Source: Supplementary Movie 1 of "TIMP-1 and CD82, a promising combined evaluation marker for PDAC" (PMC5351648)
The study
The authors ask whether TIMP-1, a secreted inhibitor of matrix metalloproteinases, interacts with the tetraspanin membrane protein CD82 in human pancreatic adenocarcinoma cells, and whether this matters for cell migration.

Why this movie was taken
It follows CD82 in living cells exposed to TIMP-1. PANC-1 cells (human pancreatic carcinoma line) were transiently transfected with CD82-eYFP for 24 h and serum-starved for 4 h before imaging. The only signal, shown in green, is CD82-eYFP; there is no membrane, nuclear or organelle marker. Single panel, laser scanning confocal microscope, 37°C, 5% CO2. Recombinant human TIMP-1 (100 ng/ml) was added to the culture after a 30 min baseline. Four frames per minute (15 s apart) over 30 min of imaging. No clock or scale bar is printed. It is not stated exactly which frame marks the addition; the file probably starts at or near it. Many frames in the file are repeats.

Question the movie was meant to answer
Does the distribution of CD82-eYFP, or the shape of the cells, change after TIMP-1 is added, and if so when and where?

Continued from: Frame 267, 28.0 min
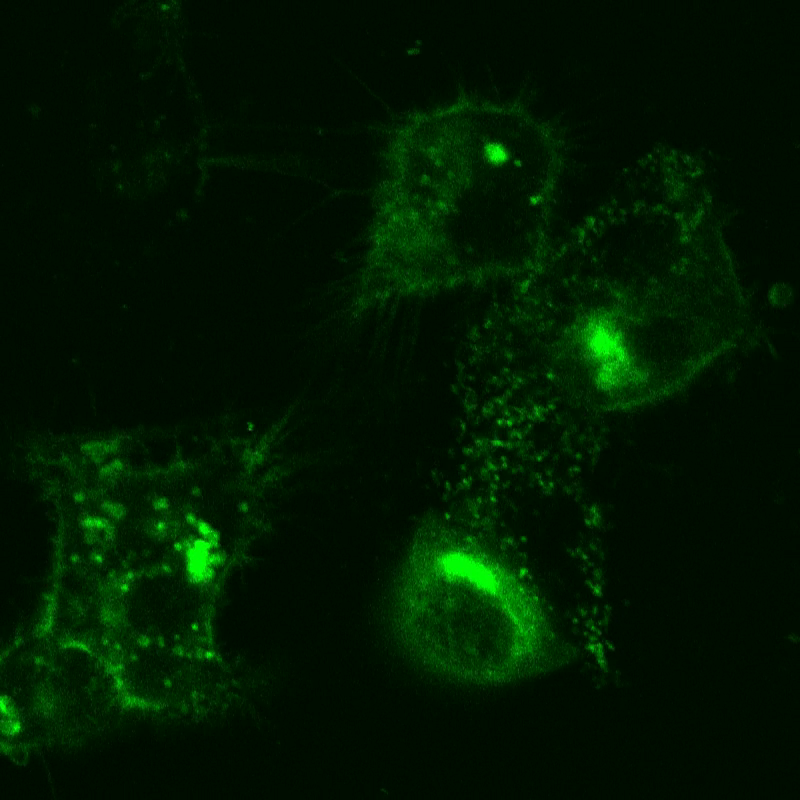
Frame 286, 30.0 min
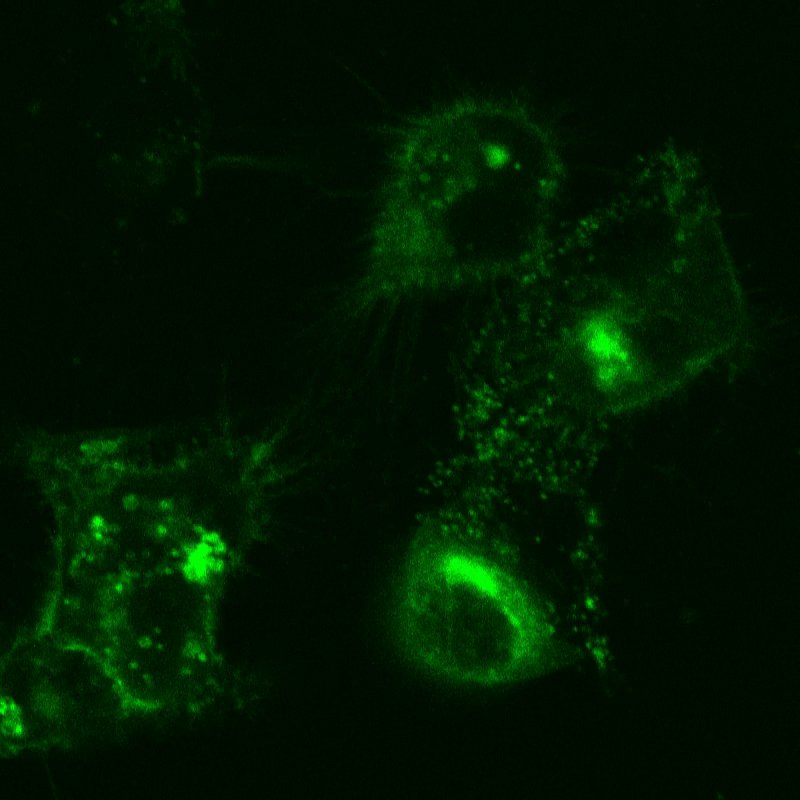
The lower-left cell draws its CD82-bearing endosomes back together rather than sending them to the surface. The curved arm of vesicles folds against its bright core by 29.1 min, making a rosette of distinct round profiles that persists to 30.0 min. This weakens the idea of one compartment shedding vesicles and favours late endosomes or lysosomes tethered together, probably by motors and docking proteins. The group across from it joins and separates within single scans, so contact there need not mean fusion. Small vesicles also collect near the cell's lower edge, without brightening the margin.

The upper cell holds its rounded, compact shape without further measurable shrinkage, with short filopodia and trailing fibres still in place. Its compact body dims in place without visible fragments or surface gain, so defocus is likelier than export. The round body outside the right-hand cell fades by about 29 min, as expected of unattached material.

Across the movie, local trafficking continues and one cell contracts while the right-hand and lower cells largely keep their outlines. I see no sustained CD82 redistribution, but without a marked addition, pre-TIMP-1 baseline or control, a subtle or early response cannot be excluded, nor the contraction assigned to TIMP-1.

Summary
These pancreatic carcinoma cells hold CD82 at their margins and filopodia and in internal pools, and CD82 carriers move continually throughout the movie. Small puncta, probably endosomes, regroup between 15 s scans, while the lower cell's Golgi-like crescent stays put for 30 min. In the lower-left cell, larger CD82-bearing bodies, probably late endosomes or lysosomes, cluster and separate: vesicles gather in a lower lobe around 11-13 min and scatter by 16.6 min, and the long body becomes a rosette by 29-30 min. I cannot confirm fusion.

The clearest change is in the upper cell. Its outline is steady until about 12 min; its tapered foot facing the lower-left cell then withdraws, its upper rim and left flank follow from about 18-22 min, and by about 26 min it is rounded and covers roughly a fifth less area. The outer margins of the right-hand and lower cells stay in place, so stage drift cannot explain this. Two imaging effects limit other readings: all compartments brighten by a similar 1.7-1.8-fold at 0.9 min, like a changed laser or detector setting, and the optical section appears to move toward the substrate before that and away again from about 12 min.

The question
The movie answers this partly. The published legend states that CD82-eYFP moved into the cytoplasm as soon as TIMP-1 was added and that filopodia retracted within 15 min. I see no such rapid transfer: internal pools already exist in the first scan, and surface and internal signals jump together at 0.9 min. Corrected for that step, the measured margins end at about 40-75% of their starting level and the internal pools at about 55-65%, with no internal gain; bleaching and focus could account for much of this.

Filopodia and fine fibres do look sparser after 12-16 min, but immobile fibres on the substrate fade and nuclear shadows sharpen together, so section height explains much of it. The upper cell still bears filopodia at 15 and 30 min. Its retraction is firmer evidence, because the cell ends smaller than in the first scans, which were also taken fairly high. It could be a TIMP-1 response, ordinary motility, starvation or light stress. With no marked addition, clear baseline, untreated control or membrane marker, neither the cause nor the onset of a response can be established.

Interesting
The contracting upper cell leaves CD82-bearing fibres toward its neighbours, and those on its upper-left side run to the edge of a faintly labelled cell, sharpening from a veil into taut strands as the cell withdraws. Retraction fibres can form tetraspanin-rich migrasomes at their tips and branch points (PMC10120322); I cannot identify any here. In prostate cancer cells, CD82 expression inhibits tail retraction (PMC3522597), so a CD82-rich cell that does retract deserves testing. I am fairly sure of the retraction, not of its trigger. Z-stacks with a membrane dye, integrin labelling and a vehicle control would help. TIMP-1 also binds the related tetraspanin CD63 (PMC7005868), so a response need not run through CD82.

The lower-left cell's rosette suggests tethered late endosomes or lysosomes. Clustering is clear, identity moderately likely. Serum and amino acid withdrawal gathers lysosomes near the nucleus in HeLa cells (PMC4893818), so serum starvation or overexpression could contribute; LAMP1, CD63 and Rab7 labelling, nocodazole, and fed or low-expressing cells would separate these causes.

Neighbouring cells store CD82 differently: the lower cell mainly in Golgi-like and ER-like pools, the lower-left cell in vesicles. The difference is clear; its cause, perhaps time since transfection or expression level, is a guess. Any TIMP-1 response might depend on surface supply. Organelle markers, a cycloheximide chase and endogenously tagged CD82 would test this.

